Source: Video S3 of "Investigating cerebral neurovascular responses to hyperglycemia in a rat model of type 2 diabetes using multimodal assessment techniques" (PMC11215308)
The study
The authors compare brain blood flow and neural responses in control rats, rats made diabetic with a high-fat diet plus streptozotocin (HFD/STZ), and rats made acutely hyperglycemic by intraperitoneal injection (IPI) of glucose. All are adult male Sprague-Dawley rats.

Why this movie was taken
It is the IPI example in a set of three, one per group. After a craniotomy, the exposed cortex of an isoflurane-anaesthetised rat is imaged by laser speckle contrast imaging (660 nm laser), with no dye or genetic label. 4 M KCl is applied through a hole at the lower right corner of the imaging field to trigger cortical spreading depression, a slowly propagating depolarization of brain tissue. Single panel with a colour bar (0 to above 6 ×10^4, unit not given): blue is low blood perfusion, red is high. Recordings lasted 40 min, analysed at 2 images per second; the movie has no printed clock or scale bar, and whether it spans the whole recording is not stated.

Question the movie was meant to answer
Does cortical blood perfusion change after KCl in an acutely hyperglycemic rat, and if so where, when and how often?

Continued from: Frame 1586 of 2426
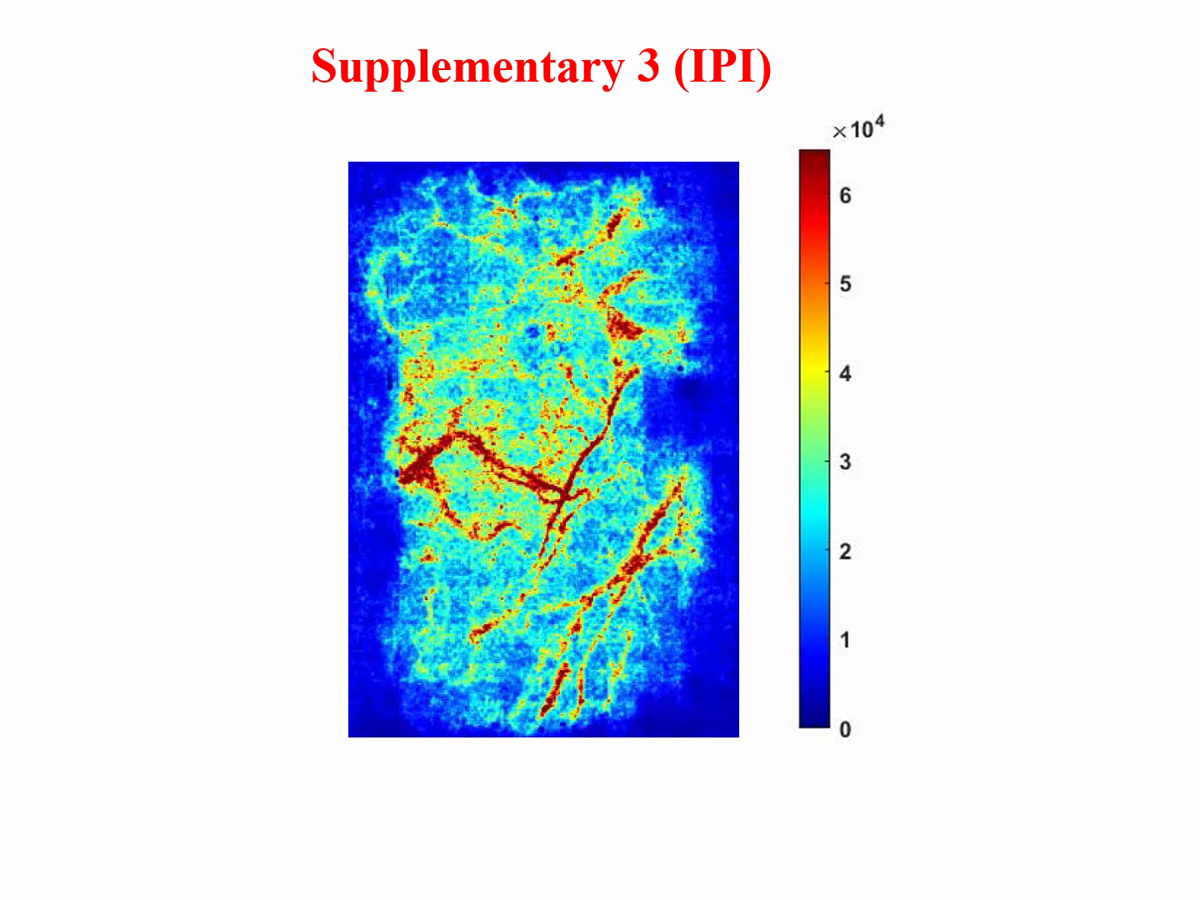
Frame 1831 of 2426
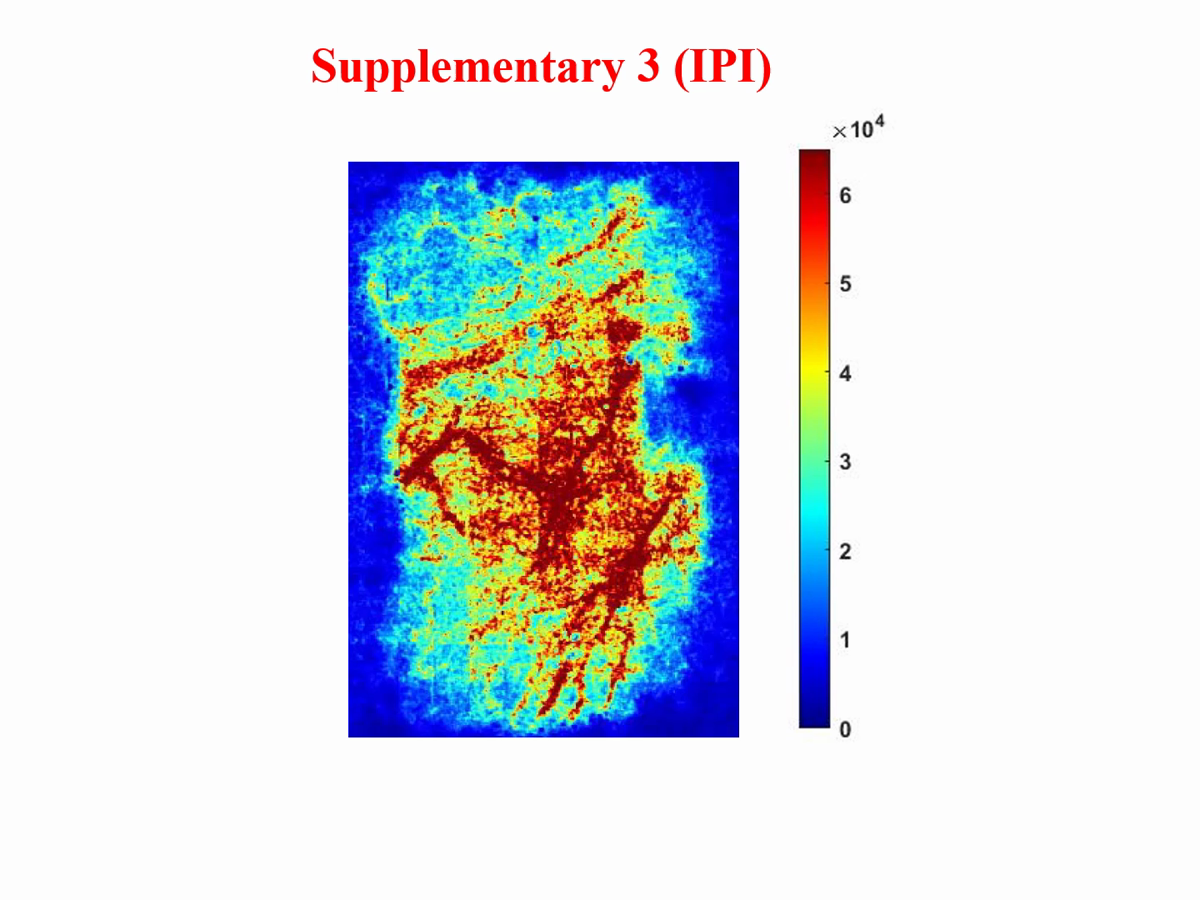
The cortex is mounting a fourth hyperemia, so tissue near the KCl has probably regained excitability and depolarized again. First the slow recovery finished: left-central parenchyma sank to about 3 ×10⁴, still slightly above its start, while the KCl-side edge sat roughly 10–15% below its own, a possible mild undershoot.

The KCl-side vessel and the oblique band then brighten while most parenchyma stays at rest, and the upper-right segment thins before broadening. This has now preceded every surge, strengthening the case for brief constriction or diverted flow ahead of the wave. Central and right-central tissue next surges past 6 ×10⁴, showing that arterioles can still dilate strongly after three waves.

The gap since the third surge is longer than the earlier ones, perhaps because KCl is diluting or tissue recovers more slowly. Parenchyma between the lower KCl-side branches already reaches about 5 ×10⁴, earlier in this surge than in the second or third and more like the first, so the route varies. The lower-left tissue and upper-left core still lag.

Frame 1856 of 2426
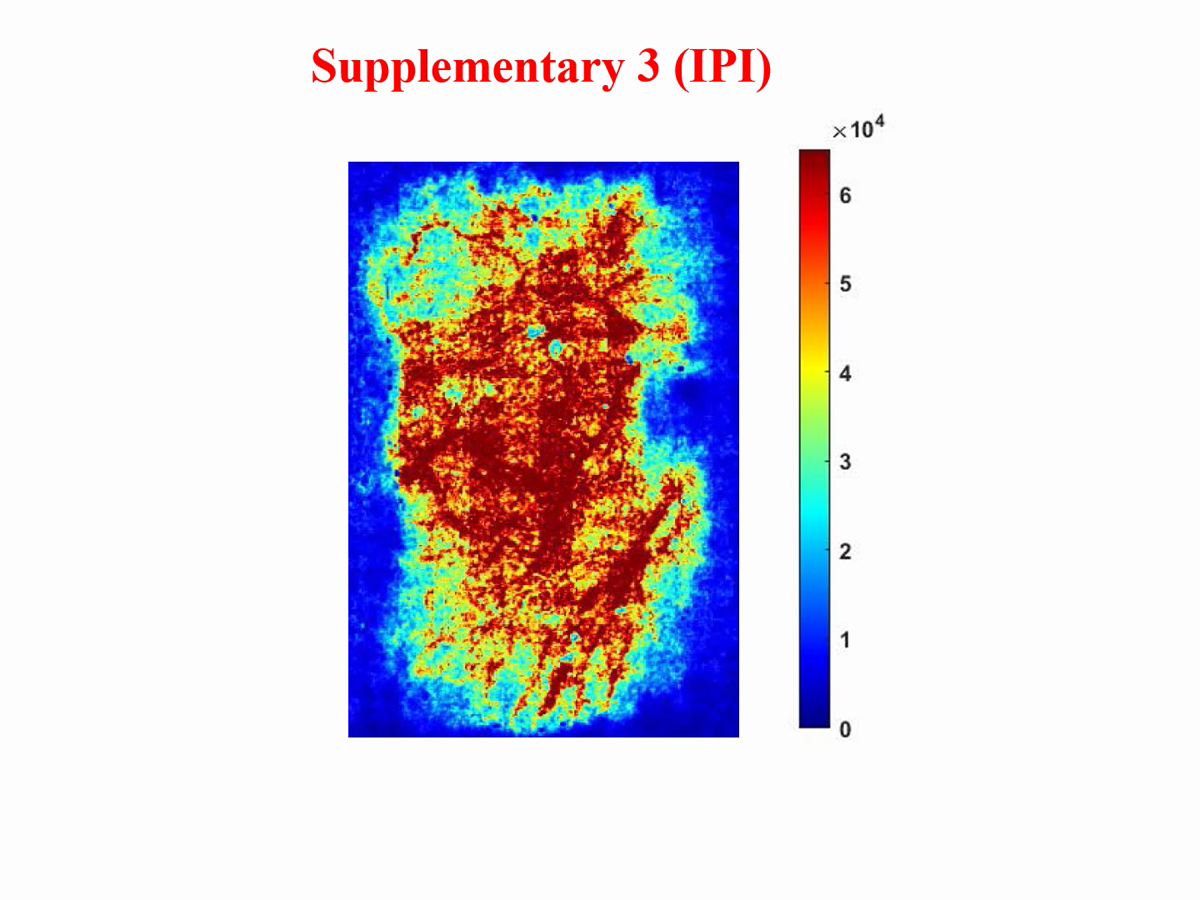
The fourth hyperemia is recruiting nearly the whole exposed cortex, so arterioles and the capillary bed can still dilate widely after three earlier waves. Central parenchyma saturates first. Flow then extends through the left-central tissue, where the arching vessel is almost lost, and across the oblique band into the upper cortex. Thin upper-left vessels strengthen before the core between them, which has nearly doubled from 1.7 to about 3 ×10⁴ and is still rising, again late.

Lower-left parenchyma climbs from about 3 to 4–5 ×10⁴ while the centre is still saturated. In waves two and three it peaked as the centre receded, so the curved route I favoured is not fixed. This broader spread looks more like the first response; the longer preceding gap may have let neurons and vessels recover more fully, although the peak is hidden by saturation.

Tissue along the outer side of the KCl-side vessel falls slightly, to about 4–5 ×10⁴, and that segment narrows a little after its early rise, suggesting local return of tone or diverted flow.

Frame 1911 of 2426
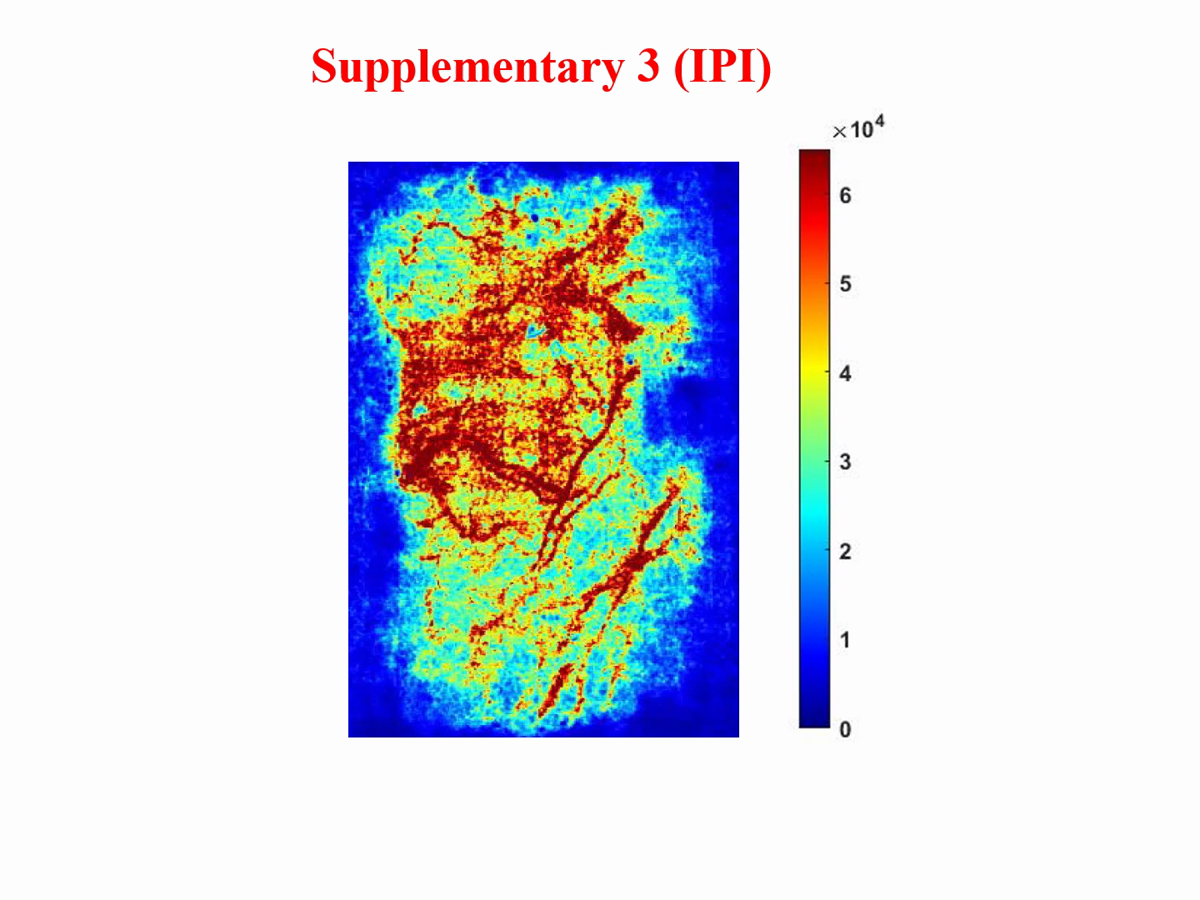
The fourth hyperemia has passed its peak and is receding outward from the KCl side, as arterioles there probably regain tone while K⁺ is cleared and pump demand eases. Parenchyma between the KCl-side and central vessels falls first, then the lower cortex drops from about 4–5 to 3–4 ×10⁴, and right-central tissue follows. The central vessel and its fine branches separate from the tissue again while staying near saturation.

Meanwhile the upper-left core climbs to more than 4 ×10⁴, over twice its level before this surge and its strongest response so far, before easing back. So the response is still reaching distant cortex as the near side recovers, and this territory is not losing its reactivity. Lower tissue now recovers early, as in the first response but unlike waves two and three, supporting a more direct spread from the KCl. The early fall beside the KCl-side vessel now looks more like the start of this recovery than diverted flow.

Left-central cortex around the arching vessel again stays high longest. No undershoot is visible yet.

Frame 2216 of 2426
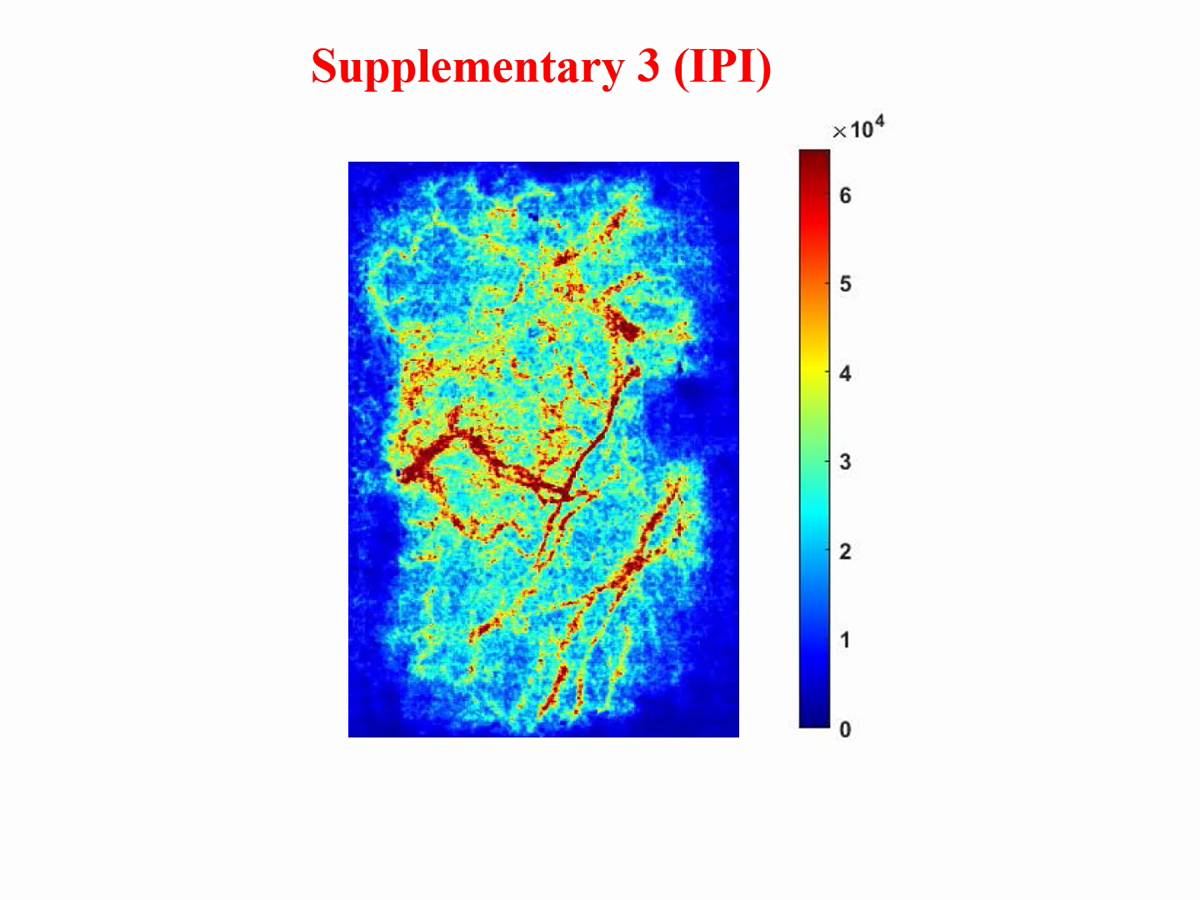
The cortex is recovering from its fourth hyperemia in the usual two phases, so the processes that end the response still work after four waves. Most of the fall comes early: upper-cortex parenchyma, the last to respond, drops from saturated or 3–5 ×10⁴ to about 2–3 ×10⁴ and the oblique band breaks into short vessel segments. Small arterioles there have probably regained tone as K⁺ was cleared. A slow decline follows, perhaps as longer-lasting vasodilators fade.

Left-central cortex again lags, still near 3–4 ×10⁴ in places, while the arching and central vessels stay saturated. This fits the fixed territorial difference inferred earlier.

Typical tissue is back at its starting flow. Cortex along the KCl-side edge lies nearly 20% below its start, consistent with a mild local undershoot although the margin beside it dims as well; the upper-left core, near 1.9 ×10⁴, is above its start. No fifth surge appears, though less time has passed than in any earlier gap, so the tissue may simply not be ready to fire again. The right-central patch stays low, but the central vessel beside it remains intact.

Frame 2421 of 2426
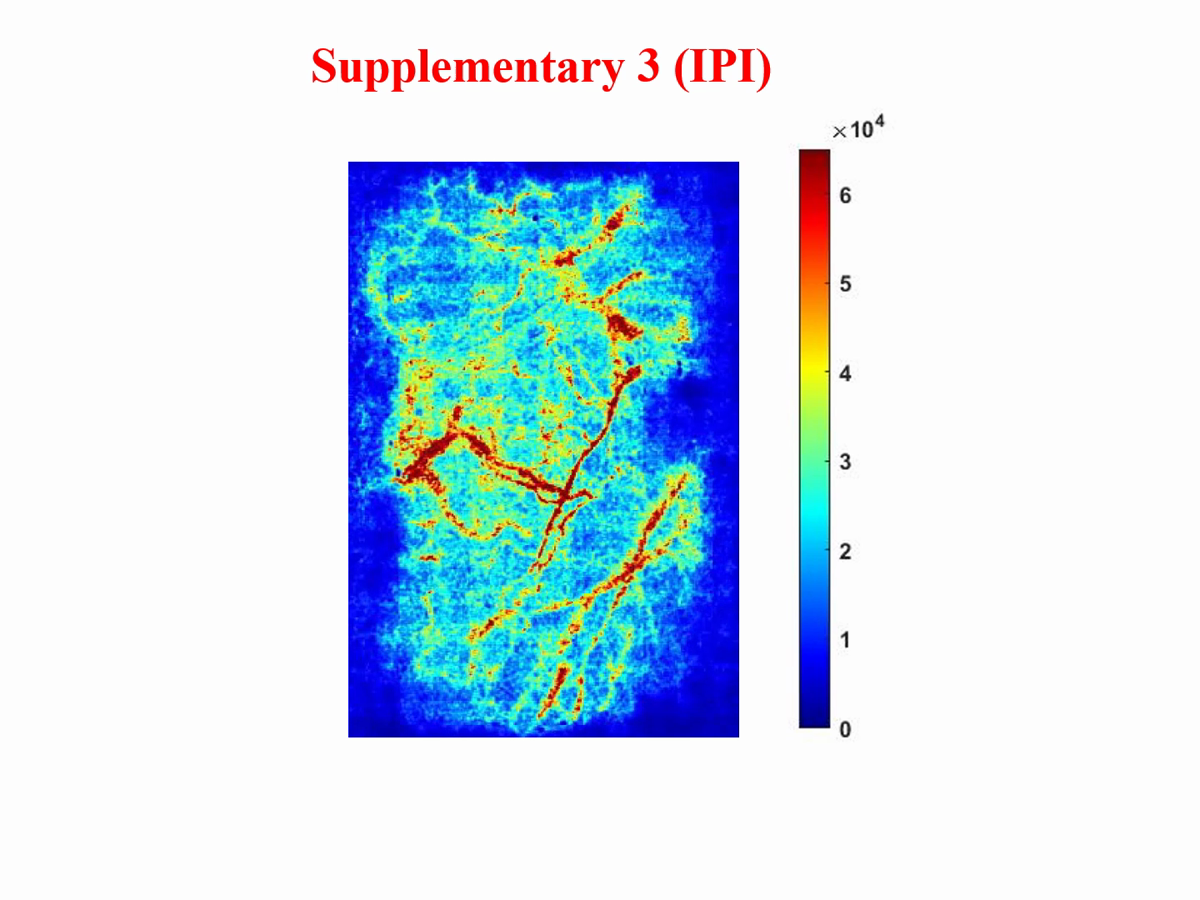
The cortex continues its slow recovery from the fourth hyperemia, with no new wave. Left-central parenchyma loses most of its remaining extra flow, falling from about 3–4 to 3 ×10⁴ as its fine vessels thin, while the arching and central vessels stay saturated. Small arterioles there have probably regained tone as lingering vasodilators fade. The cortex ends redistributed rather than uniformly low: left-central flow is still about 20% above its start, typical tissue is within a few percent of it, and the KCl-side edge is nearly 20% below, a possible mild undershoot that optical dimming at that edge could exaggerate.

The quiet since the fourth surge now exceeds the first two gaps but not the longest, so a fifth depolarization remains possible.

Across the movie, this acutely hyperglycemic cortex mounts four large, reversible hyperemias. They reach the highest flow centrally; the upper-left core stays lower but still doubles or more each time, so vessels keep their capacity to dilate. Whether glucose alters the size or frequency needs the control rats, and perfusion alone cannot prove each depolarization. The right-central patch was probably material over the surface, since a vessel it hid came back intact.

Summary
In this acutely hyperglycemic cortex, pial vessels feed penetrating arterioles and capillaries, so arteriolar tone sets much of the tissue flow. Without a clock, I give times as frames.

At rest (frame 1), most parenchyma lies near 2–3 ×10⁴. Four hyperemias follow, half-risen near frames 141, 701, 1206 and 1831. Each probably reflects a spreading depolarization, in which neurons and astrocytes release K⁺, ion pumps raise energy demand, and vasodilators relax arteriolar smooth muscle. Flow strengthens first in the KCl-side vessel and an oblique upper band, then central parenchyma exceeds 6 ×10⁴, and more distant tissue follows later.

Tissue flow then falls quickly, followed by a slow decline, as ion gradients are probably restored and arterioles regain tone (frames 261–441, 766–886, 1281–1586 and 1911–2421). Left-central cortex recovers last each time. By frame 2421 typical tissue is back at its starting level, but left-central cortex is about 20% above it and the KCl-side edge nearly 20% below.

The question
Yes: cortical perfusion changes repeatedly after KCl, with four large hyperemias. The movie answers where and how often clearly for this rat, but when only partly, because the time of KCl application and the frame interval are not shown.

Frames 136–211, 701–766, 1191–1281 and 1831–1911 show the surges; frames 441, 886, 1586 and 2421 show recovery between or after them. Surges are 505–625 frames apart, about 8–10 min if the movie spans the whole 40 min recording. Central and right-central cortex reaches the highest flow. Waves one and four spread outward from the KCl side; waves two and three reach the upper right first and the lower left last. The upper-left core stays low in absolute flow but at least doubles each time. Saturation hides the peaks. No cortex-wide undershoot appears; a mild one along the KCl-side edge is uncertain, because the margin beside it also dims. The companion recordings show about six surges in a control rat and one large surge in a diabetic rat over the same number of frames. Fewer waves here would fit reports that hyperglycemia lowers their frequency (PMC11505892), but one rat per group cannot show what glucose changes.

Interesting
1. An upper-right vessel segment thins just before all four surges, as the oblique band brightens. Arterioles there may constrict briefly ahead of the depolarization, or the dilating band may divert flow. I am confident of the thinning, but not of its cause. Two-photon vessel diameters with simultaneous DC potential recording would separate these.

2. Left-central cortex recovers slowest after every wave, and the middle of its arching vessel, faint at rest and dipping before the first surge, ends stronger than it began (frames 1, 441, 2421). Its arterioles may regain tone slowly, repeated waves may reset flow distribution, or fluid may have covered it at first. I am confident of the slow recovery, less so of a lasting reset. Artery–vein mapping, longer recording and KCl-free controls would test it.

3. The lower cortex fills late in waves two and three, but recovers early in waves one and four. The depolarization may change route with local refractoriness, or vascular delay may vary. I am confident of the timing difference, unsure of the cause. Electrode arrays or K⁺ or calcium imaging alongside speckle would tell.

